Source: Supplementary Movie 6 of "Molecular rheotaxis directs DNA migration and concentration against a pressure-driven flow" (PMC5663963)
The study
No cells are filmed. The authors pump a high ionic strength running buffer by pressure out of a glass microcapillary into a reservoir of dilute DNA in low ionic strength buffer, with no applied electric field, and ask how the DNA near the orifice responds to flow rate, time and buffer composition.

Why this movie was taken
It is the high flow rate case in a series on the effect of flow. The DNA is HindIII-digested lambda phage DNA, stained with PicoGreen in the fluorescence microscope experiments; brighter means more stained DNA. Single greyscale panel, epifluorescence, 10x air objective. The view is probably head-on to the capillary end, as stated for Movie 2, with the lumen opening in the middle. The methods say images were taken once per second and movies assembled at 10x speed. Exact pressure, buffer and lumen diameter are not stated for this movie (Movies 2 to 5 used 10 µm). No clock or scale bar is printed.

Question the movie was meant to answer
At a high outflow rate, how is stained DNA distributed around the capillary orifice, and does this change over time?

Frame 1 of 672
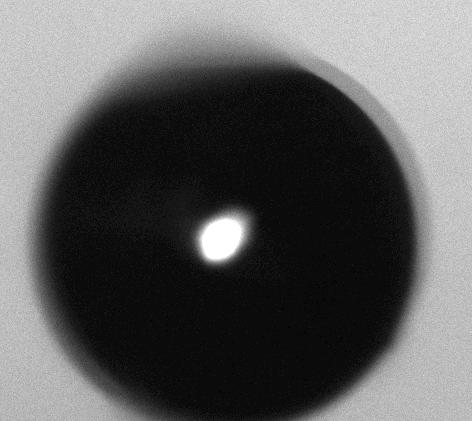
The system is a cell-free pool of lambda DNA fragments, from about 0.1 to 23 kb, meeting salty buffer pumped from a capillary. Each fragment is a flexible, negatively charged coil in a cloud of counterions, and bound PicoGreen reports where the DNA is. Outflow should carry DNA away from the mouth, while the salt gradient between jet and reservoir could drive the coils toward higher salt (diffusiophoresis). The movie tests how these motions balance when outflow is fast.

DNA is already concentrated at the orifice: a compact patch near the centre of the capillary end far outshines the fairly uniform reservoir. Because the pumped buffer is the running buffer and the DNA was put in the reservoir, this DNA probably migrated inward against the outflow, with no electric field to pull it. The patch is saturated, so its brightness cannot give the amount of DNA or its internal arrangement. Its slight elongation is probably not real, because the capillary rim is doubled in the same direction. A very dim plume reaches from the patch toward the rim on the side opposite the small rim notch, so some DNA may already be leaving or entering along it. The surrounding dark disc is mostly the glass face, though DNA-poor outflow over it may add to the darkness. One frame cannot show whether the patch is growing, steady or about to be swept away.

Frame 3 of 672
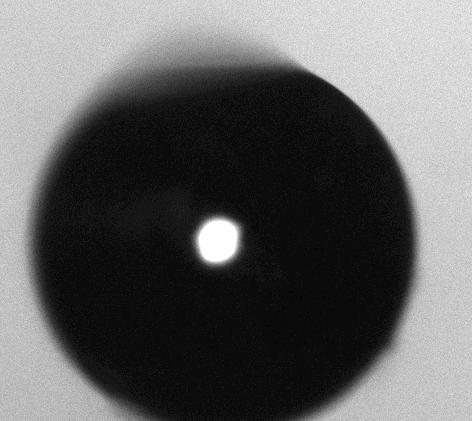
Most of the DNA at the orifice stays concentrated and compact against the fast outflow, while a little appears to be shed. The patch is nearly round and about the same size as before; its elongation has gone together with the doubled rim, so the capillary or view moved during the first exposure, or two images were blended.

The dim plume beside the patch is still there, on the side opposite the notch, and its brightest part now lies well clear of the patch, as a packet of released DNA would. Two frames cannot show which way it is moving. Because the patch and rim kept their relative positions, the bulk of the DNA appears to be held at the mouth. That is consistent with inward migration up the salt gradient roughly balancing outflow, but individual molecules cannot be followed, and saturation would hide continued accumulation. The reservoir still glows evenly up to the glass rim, so no wide depletion of DNA is visible. The interval is too short, probably about two seconds, to call this a steady state.

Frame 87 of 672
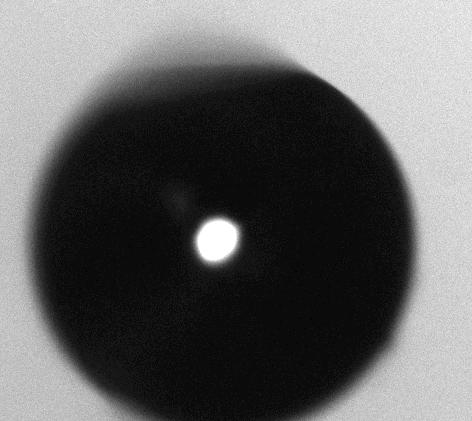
The trap sheds a little DNA outward and then holds over a much longer stretch, probably about 80 seconds if each movie frame is one camera image. In roughly the first 20 seconds the dim packet opposite the notch moves steadily outward by about a third of the capillary's radius and fades near the rim. That is direct evidence of outflow carrying some DNA away. Most of the DNA stays, so inward migration probably keeps returning or replacing coils; DNA stuck to the glass would also stay put, and this view cannot exclude that.

Later a very faint band extends from the patch toward the rim and swings slowly from the packet's direction, away from the rim's blurred sector. A small drift in the flow around the mouth could redirect escaping DNA like this, but the band is barely above background.

The trapped DNA keeps nearly the same size but becomes a slightly tilted oval while the capillary rim holds still, so the reshaping is probably real. Because the patch is saturated, its stable outline does not show that the amount of DNA is constant. A faint glow beside the patch settles into a small, persistent spot, which could be a little DNA or light scattered by the glass. The surrounding reservoir shows no clear depletion.

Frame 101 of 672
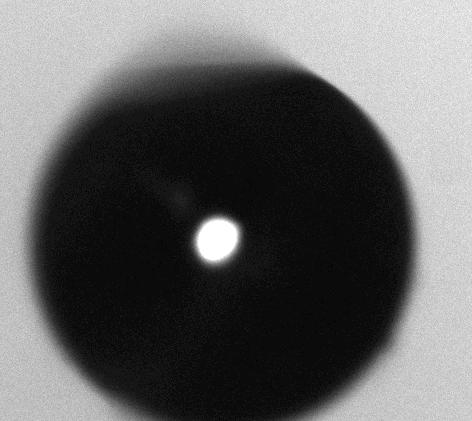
The DNA trap at the mouth holds for roughly another 14 seconds at one image per second: the saturated patch keeps its position, size and slightly tilted oval shape to within the flicker between images. The oval now looks like a lasting feature of the trap rather than a passing distortion, as expected if a fixed asymmetry in the flow, salt or orifice sets it.

The change is outside the patch. The very faint band reaching toward the rim swings a further 20 degrees or so in the same direction while the capillary does not turn. It may be a thin stream of DNA redirected by drifting flow, although it is only a few grey levels above the glass and the direction of DNA movement along it cannot be read.

The faint spot beside the patch stays put, with a very dim tail pointing away toward the capillary rim. Unlike the band it does not turn, so scatter from the glass remains a good explanation for it. The reservoir remains evenly stained, so any DNA captured or lost is too little to change it visibly.

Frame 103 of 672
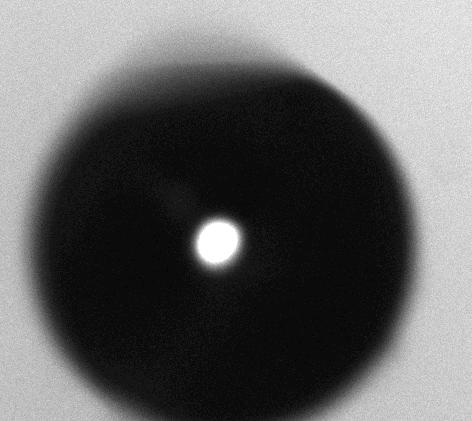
The trapped DNA shows no clear change over these roughly two seconds: the patch at the mouth stays saturated, compact and slightly oval, and no bright plume leaves it. Its margin softens, but the capillary rim blurs at the same moment, so a change of focus explains this better than DNA spreading into the jet. The patch also shifts by a small fraction of its width while the rim barely moves. Refocusing could do that if the DNA lies at a different depth from the rim, so I would not read it as the trap moving.

The faint spot and its dim tail spread and weaken together with this blur, so their fading is not evidence that DNA has been released or drawn in. The very faint band toward the rim is still present, without a resolvable turn in so short a time. Most of the DNA probably remains balanced between inward migration and outflow, in a reservoir that still looks undepleted.

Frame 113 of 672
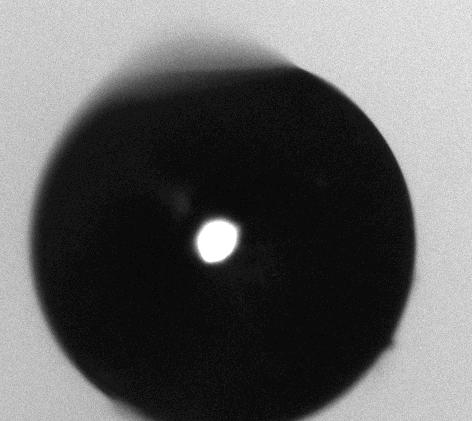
The DNA stays trapped at the mouth through about ten more seconds of outflow, with no bright plume and no visible depletion of the reservoir. What changes is mainly focus: the rim sharpens progressively, and the DNA patch and faint neighbouring spot sharpen with it, so the patch's slight tightening is not evidence of compaction or loss. The very faint band toward the rim swings a little further in the same direction and becomes hard to separate from the background, so any DNA escaping along it is now minimal.

The shared sharpening suggests that the trapped DNA sits close to the glass face rather than far out in the jet, which weakens my earlier idea that it lies at a different depth from the rim. The patch now looks less like a smooth oval and more lopsided, with blunt corners. The glass end is itself irregular, with a small notch in the rim and one sector that stays blurred, so an uneven mouth could be shaping the flow and salt around the DNA.

The faint spot's recovery confirms that its fading was optical. It probably lies near the glass, as a little DNA or scattered light.

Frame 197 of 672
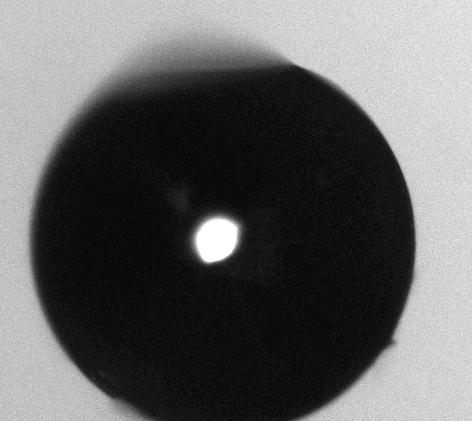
The DNA stays trapped at the mouth through roughly another 84 seconds of fast outflow, if each frame is one camera image, and the trap may still be filling slowly. The saturated patch widens by only a few percent, its halo strengthens slightly, and one blunt corner becomes more distinct. The capillary rim does not blur, so defocus is a poor explanation. As DNA accumulates, more of the patch's edge would cross the saturation limit, so slow net capture would look like this, but the change is near the limit of what can be measured. My earlier near-steady balance may therefore be a slow gain.

The faint spot persists while its dim tail weakens, without visible transport along it. A second, equally dim glow lies on the opposite side of the patch, which makes light scattered by the glass more likely than a DNA stream. The reservoir still shows no depletion, and no plume leaves the trap.

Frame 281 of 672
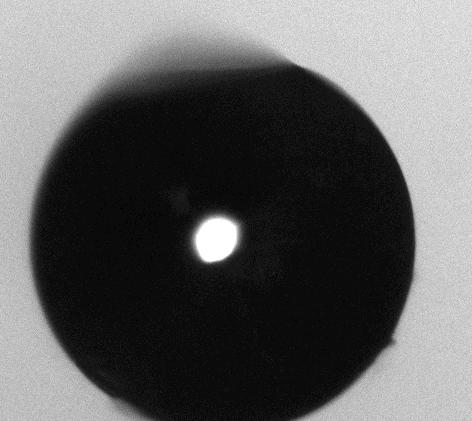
The trapped DNA stays at the mouth for roughly another 84 seconds at one image per second, with inward migration and outflow still apparently close to balance. The patch keeps its width and position to within the flicker between images, so the slight widening I read as slow filling has not visibly continued. That weakens the case for steady net gain, although saturation still hides any DNA added in the interior.

The blunt corner at the patch's margin ends a little rounder and fuller. Redistribution of DNA along the edge could do this, but so could a small change of focus, since the rim's sharpness also varies over the interval.

The faint neighbouring spot stays in place, and its tail comes and goes without any visible transport before both look weaker at the end. It therefore gives no evidence of DNA entering or escaping. No plume leaves the trap, and the reservoir stays evenly stained, so capture remains too small or too local to deplete it visibly.

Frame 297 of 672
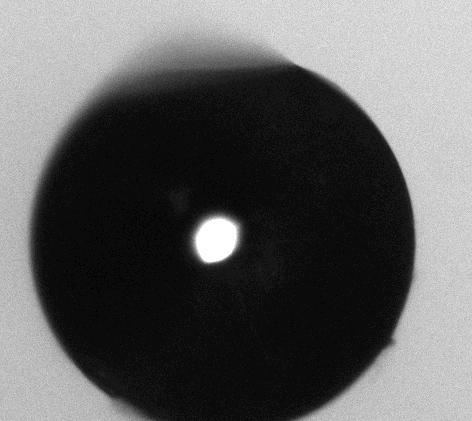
The DNA at the mouth stays trapped with no resolvable change over about 16 more seconds, if each frame is one camera image. The saturated patch keeps its width and position against the capillary rim, no plume leaves it, and the reservoir stays evenly stained, so inward migration and outflow still appear to be close to balance.

The patch's blunt corner looks slightly more pointed again and its halo a touch wider. These differences are about as small as the flicker, so the rounding I noted last time was probably flicker or focus rather than DNA redistributing along the edge. The faint neighbouring spot varies in strength without moving, and shows no DNA entering or leaving.

The patch has not shrunk after about five minutes of imaging, although PicoGreen can bleach under illumination. Fresh stained DNA may be replacing what is bleached or lost, but saturation could equally hide a slow decline.

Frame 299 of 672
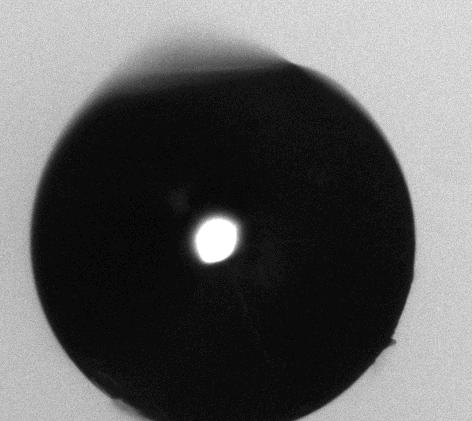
The DNA stays trapped at the mouth over these roughly two seconds, and nothing suggests that the balance between inward migration and outflow has shifted. The saturated patch keeps its position, width and blunt corner, no plume leaves it, and the reservoir stays evenly stained.

The patch's dim halo broadens slightly, which could mean DNA spreading at the trap's edge. The glass rim also changes, though, sharpening along one side and near the notch while softening elsewhere. A small focus shift across an end face that is not flat, or a slight movement of the capillary, therefore explains the halo better than DNA release or capture.

A very faint, thin line on the glass beyond the patch comes out a little more clearly with this shift, while the neighbouring spot stays put. The line is probably a scratch or crack scattering light from the DNA, since no material moves along it. That modestly favours glass scatter for the other fixed glows too.

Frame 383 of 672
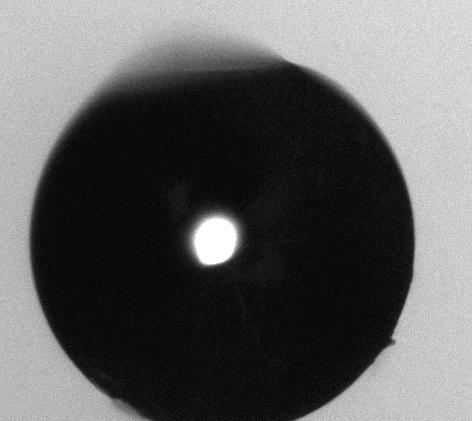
The DNA trap is slowly gaining, and late in the interval a weak stream of DNA probably begins to leave or enter it. Over roughly 84 seconds, if each frame is one camera image, the saturated patch grows steadily by about 8% in area, mostly toward its blunt corner, while its halo broadens. The reservoir does not brighten and no focus change matches so gradual a growth, so net capture is the likeliest reading; inward migration would then be slightly ahead of outflow.

In about the last ten seconds a dim glow beside the patch stretches diagonally outward in one direction, toward the rim between the blurred sector and the notched side. Trap light scattered by the glass should brighten the fixed glows together rather than lengthen one of them, so a thin DNA stream is more likely, though it is barely above the background and the direction of movement along it cannot be read. The fixed spot and the crooked thin line stay where they were, supporting scatter for those. No bright plume leaves the trap, and the reservoir shows no visible depletion.

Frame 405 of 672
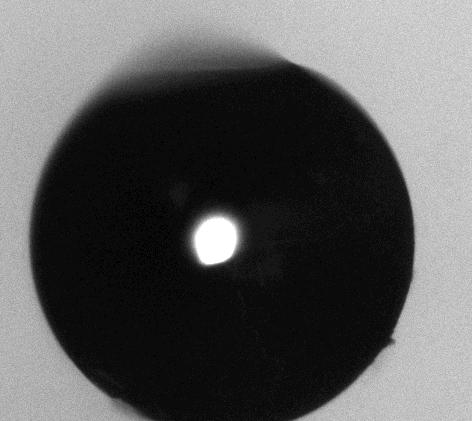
The trap holds, and the weak stream of DNA extending from it changes direction. Over about 22 seconds, if each frame is one camera image, the dim band beside the saturated patch swings steadily by about 25 degrees, from pointing diagonally outward, nearer the blurred sector of the rim, toward the notched side. The rim, notch and small faint spots stay put, so the capillary did not turn and light scattered by fixed glass cannot easily explain the swing. The band is barely above the dark background, so this remains tentative.

The stream could be DNA escaping with the outflow or being drawn in along the salt gradient; the sideways swing does not show which way molecules move along it. A slow shift in the flow around the mouth probably redirects it. Glass scatter still suits the fixed spots and line.

The patch reaches its largest size and stops growing, so capture and loss are now about equal. The reservoir dims by a few percent on all sides together, and the dark glass face dims too. That is more like lamp drift than depletion by the trap, which should start around the mouth.

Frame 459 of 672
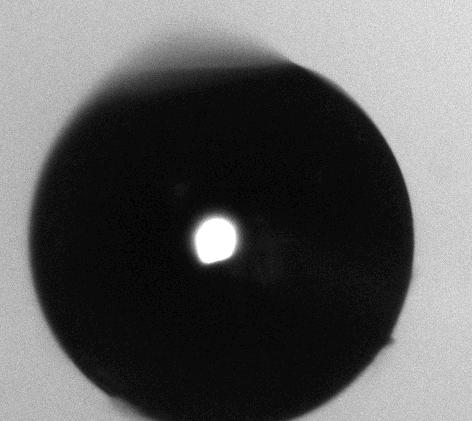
The weak DNA stream persists and keeps turning the same way, while the trap begins to lose ground. Over about 54 seconds, if each frame is one camera image, the dim band sweeps through about 30 degrees, from slightly toward the blurred sector of the rim round to the notched side. It is straightest and clearest midway, when it reaches the rim, and weaker at the end. This continued one-way swing makes flicker unlikely. The rim and notch barely move, so the flow or salt pattern around the mouth is probably drifting slowly. Whether DNA moves inward or outward along the band remains unreadable, and a shifting beam of trap fluorescence within the glass is also possible.

The saturated patch loses about 7% of its area, with its margin facing the notched side retracting and flattening so that the blunt corner is more distinct. Slow net loss along the stream would do this, with outflow slightly ahead of inward migration, but bleaching could too. The fixed spots and line fade without moving, so they show no transport. The reservoir dims slightly further, then recovers, with no sign of depletion centred on the trap.

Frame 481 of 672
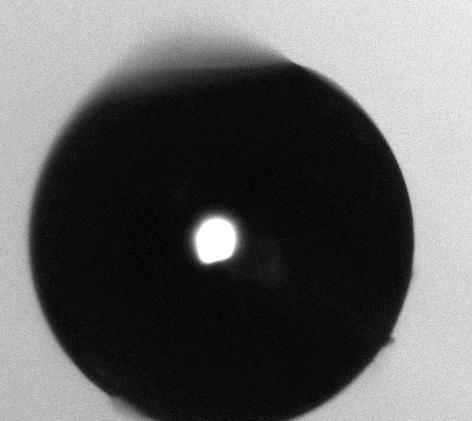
The weak DNA stream continues to turn the same way while the trap at the mouth slowly shrinks. Over about 22 seconds, if each frame is one camera image, the dim band swings a further 15 to 20 degrees, weakens, and now points almost at the rim notch. The capillary itself does not turn, so slow drift in the flow or salt around the mouth remains the likeliest cause, with a shifting beam within the glass still possible. The direction of DNA movement along the band is still unreadable.

The trapped DNA stays saturated, with its blunt corner and flattened margin retained. Its bright core loses about another 3% of its area, small by itself but continuing the decline since the stream became established, so slow DNA loss is more likely than a change of focus. The core shrinks even though its surroundings brighten, which argues against a dimming lamp.

The reservoir brightens by several percent, most on the notched half. Mixing could be bringing in less-bleached or more concentrated stained DNA, but a drift in illumination is equally possible. It gives no sign of depletion by the trap.

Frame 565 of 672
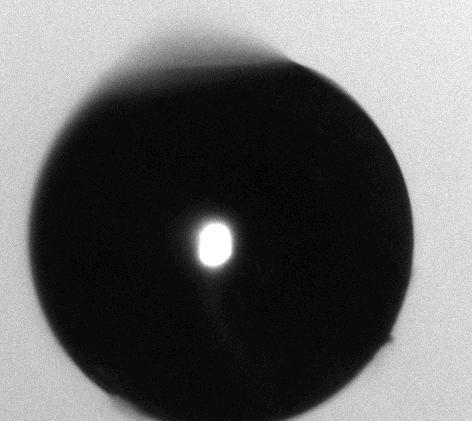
The DNA trap is shrinking faster and changing shape, probably because the flow or salt pattern holding it keeps drifting. Over about 84 seconds, if each frame is one camera image, the saturated patch narrows steadily by roughly a sixth but shortens only slightly, losing nearly a fifth of its area. Its blunt corner rounds off, leaving an oblong. The rim shows no matching blur, so this is more than refocusing and extends the slow loss already under way.

The halo broadens late, mainly on the side away from the notch. DNA may be spreading out of the core or being lost while some remains at the edge; bleaching could also shrink the saturated area. Saturation prevents a choice.

The weak stream swings about 50 degrees more in the same direction, past the notch. It almost fades out on the way, then returns brighter and curved in the last ten seconds or so. The patch's flat margin seems to turn with it before rounding, so one drifting flow pattern may shape both. Whether DNA moves in or out along it is still unreadable. The fixed spots dim as it passes, and the reservoir shows no depletion.

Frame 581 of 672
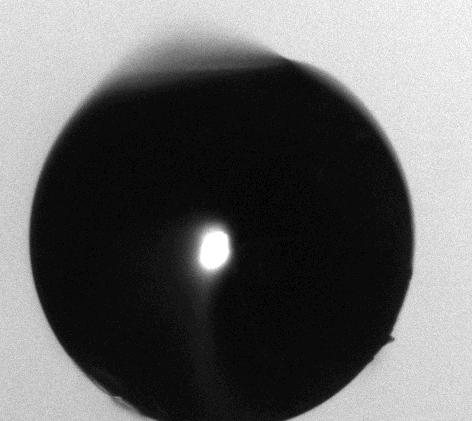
The trap is now losing its hold quickly, with DNA probably escaping along the stream. Over about 16 seconds, if each frame is one camera image, the saturated core loses roughly a quarter of its area while the stream brightens, widens and reaches the rim. A shrinking core feeding a growing stream fits outflow gaining over inward migration, but molecules cannot be followed along the stream, so inward draw is not excluded. The stream's curve and brightening beside a smaller source make my alternative of a beam within the glass unlikely.

The halo spreads on the side away from the notch, so some DNA may also be dispersing over the glass face. The stream keeps turning the same way, suggesting that the flow pattern is still drifting.

Late on, one side of the rim sharpens and another blurs, so the capillary tip or focus shifted. That may exaggerate the core's final retraction on the side facing the blurred sector, but the stream brightened before it. The reservoir remains undepleted.

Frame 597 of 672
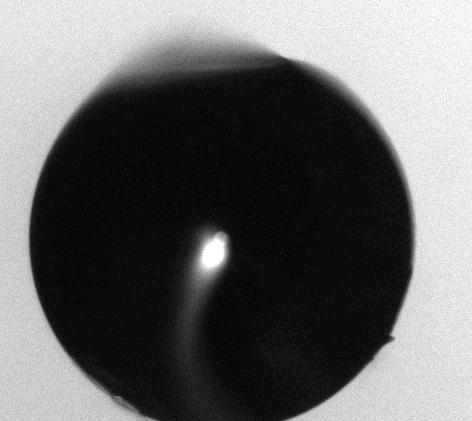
The trap is now visibly emptying into the stream. Over about 16 seconds, if each frame is one camera image, the saturated core loses about half of its area while the stream brightens steadily along its length. The rim stays about equally sharp, so defocus does not explain this. Outflow, or a drifting salt gradient, is probably overcoming the inward migration.

The core clears first at the end opposite the stream, as expected if DNA is pushed across the mouth and out the other side. A small rounded outline appears there as brightness falls below saturation; it may be the lumen edge, with the remaining DNA lying beside it.

The stream's base keeps turning away from the notch while its outer part lags, curving back. DNA released earlier and carried outward would trail like this, favouring escape over inward draw, although a curved flow could do the same. The diffuse halo on that side gathers into the stream rather than spreading further, so broad dispersal over the glass now looks less likely.

Near the end a separate, very dim glow appears toward the notch, well away from the stream. It is not yet clear whether it is DNA gathering there or a little released DNA.

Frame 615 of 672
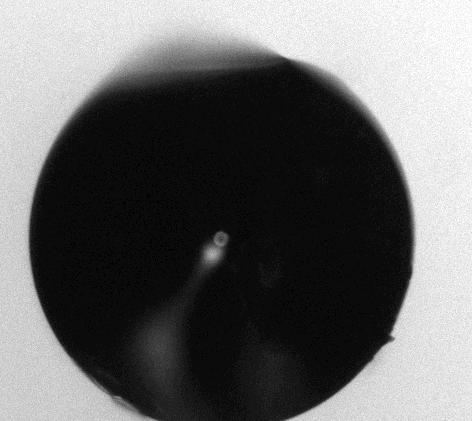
The trap has lost most of its DNA, and the released DNA is now being carried outward. Over about 18 seconds, if each frame is one camera image, the core shrinks below saturation. The stream then thins next to the mouth while a broad cloud of DNA collects farther out and moves toward the rim. A thinning source behind an outward-moving cloud fits outflow beating inward migration, and inward draw along the stream now looks unlikely. The cause could be a change in pumping or a weakening salt gradient.

Because so much DNA left, most of it was not stuck to the glass. A small, still fading remnant lies beside a sharp ring with a darker centre, probably the lumen edge. It could be weakly held or adsorbed DNA.

The separate glow toward the notch brightens and draws into a compact patch even as the trap dims, so it is not trap light scattered by the glass. It may be dispersed DNA, or reservoir DNA beginning to collect at a new place. The fixed spot beside the mouth also becomes clearer. The reservoir shows no depletion.

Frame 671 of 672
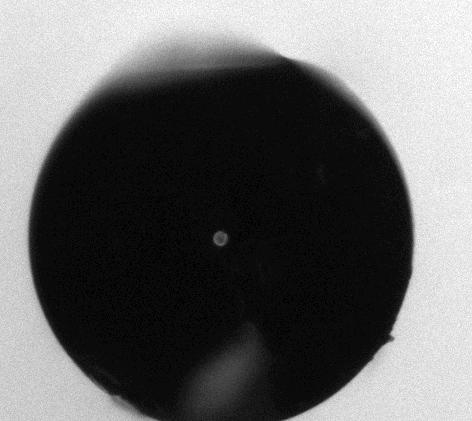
The mouth no longer holds a visible DNA trap. Within roughly the first 15 seconds of this 56-second interval, at one image per second, the remnant beside the lumen fades completely and the cloud it released disappears toward the rim. The remnant was therefore probably weakly held DNA rather than adsorbed DNA. The lumen ring stays steadily dim. The authors' other movies of 10 µm capillaries show a similar small glow at the mouth before DNA gathers, so it probably marks the lumen and needs no stuck DNA.

DNA collects farther out instead. The glow toward the notch becomes a brighter cone with its tip toward the mouth. Its total signal rises about fourfold over some 40 seconds and then levels off; its tip first advances toward the mouth, then stops and slips back slightly. The cone swings in the same direction as the earlier stream while the rim holds still. Because it strengthens with no visible source at the mouth, simple dispersal of trap DNA is unlikely. Inward-migrating reservoir DNA may be stalling where the spreading outflow is slower, with the pattern still drifting; the authors' faster-flow movies likewise show DNA collecting around, not on, the lumen. Recirculated trap DNA could contribute. The trap was thus long-lived but not permanent; whether pressure or salt changed is unknown. The reservoir remains undepleted.

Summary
Stained lambda DNA fragments gathered at the mouth of a capillary pumping salty buffer outward, with no applied field. The likely mechanism is diffusiophoresis: the salt gradient drives the coils inward against the outflow, and they collect where the two motions balance. The movie shows the DNA's location, not this force. Times assume one camera image per second per frame.

DNA was already trapped at the start. In the first 20 s or so a dim packet was carried outward from it, and a very faint band then swung round the mouth until about 113 s. The saturated patch held, growing by about a quarter in area between 113 and 400 s. From about 380 s a faint stream extended from the trap and slowly turned. The patch then shrank, by about a tenth in area by 481 s and a quarter by 565 s. It emptied along the brightening stream, fell below saturation by about 610 s, and was gone by about 630 s. A dim lumen ring remained at the mouth, while a cone of DNA brightened farther out. The reservoir dimmed and recovered by several percent around 380 to 480 s, probably from lamp drift or mixing, but showed no depletion centred on the trap. Why the balance failed is unknown; drift in flow, pressure or salt is possible.

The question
The movie answers this partly. At high outflow, DNA was concentrated in a compact patch at the orifice, with little over the surrounding glass face (frames 1, 113 and 299). The distribution did change: the patch grew slowly to about frame 400, shrank by frame 565, emptied outward through frames 581 to 615, and was absent in frame 671, when a cone of DNA lay away from the mouth. High outflow therefore allowed long but not permanent trapping, in line with the authors' description of a bolus destabilised until it leaves the orifice. Saturation hides how much DNA accumulated, and the initial capture is not shown. The movie alone cannot show that flow rate caused the loss. In the authors' 60 psi movie the DNA stays over the mouth, and in their 120 and 240 psi movies it forms a ring around it, which supports an effect of flow; pressure records for this movie are still needed.

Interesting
First, the weak stream turned one way for minutes before the trap failed, while the capillary held still, and the patch began to shrink soon after the stream appeared. An earlier, fainter band had turned the opposite way without the trap failing. Drifting flow may have destabilised the trap. The later turning is fairly certain, the causal link a guess. Imaging tracer beads with logged pressure would test it.

Second, the early patch was roughly two and a half to three times as wide as the ring later exposed at the mouth. That ring is very probably the lumen, since the other movies show a similar glow there before DNA gathers. DNA was thus held around the opening, not only inside it. I am moderately sure, because saturation and blur enlarge the patch. Shorter exposures and confocal sections would locate the DNA.

Third, a cone of DNA strengthened away from the mouth after the trap vanished. Reservoir DNA may stall in slower outflow there, as it seems to in the ring-forming movies, or released DNA may recirculate. Its presence is clear, its source uncertain. Differently labelled DNA added to the reservoir after trapping would distinguish these, and a salt dye would show whether the cone follows the gradient.

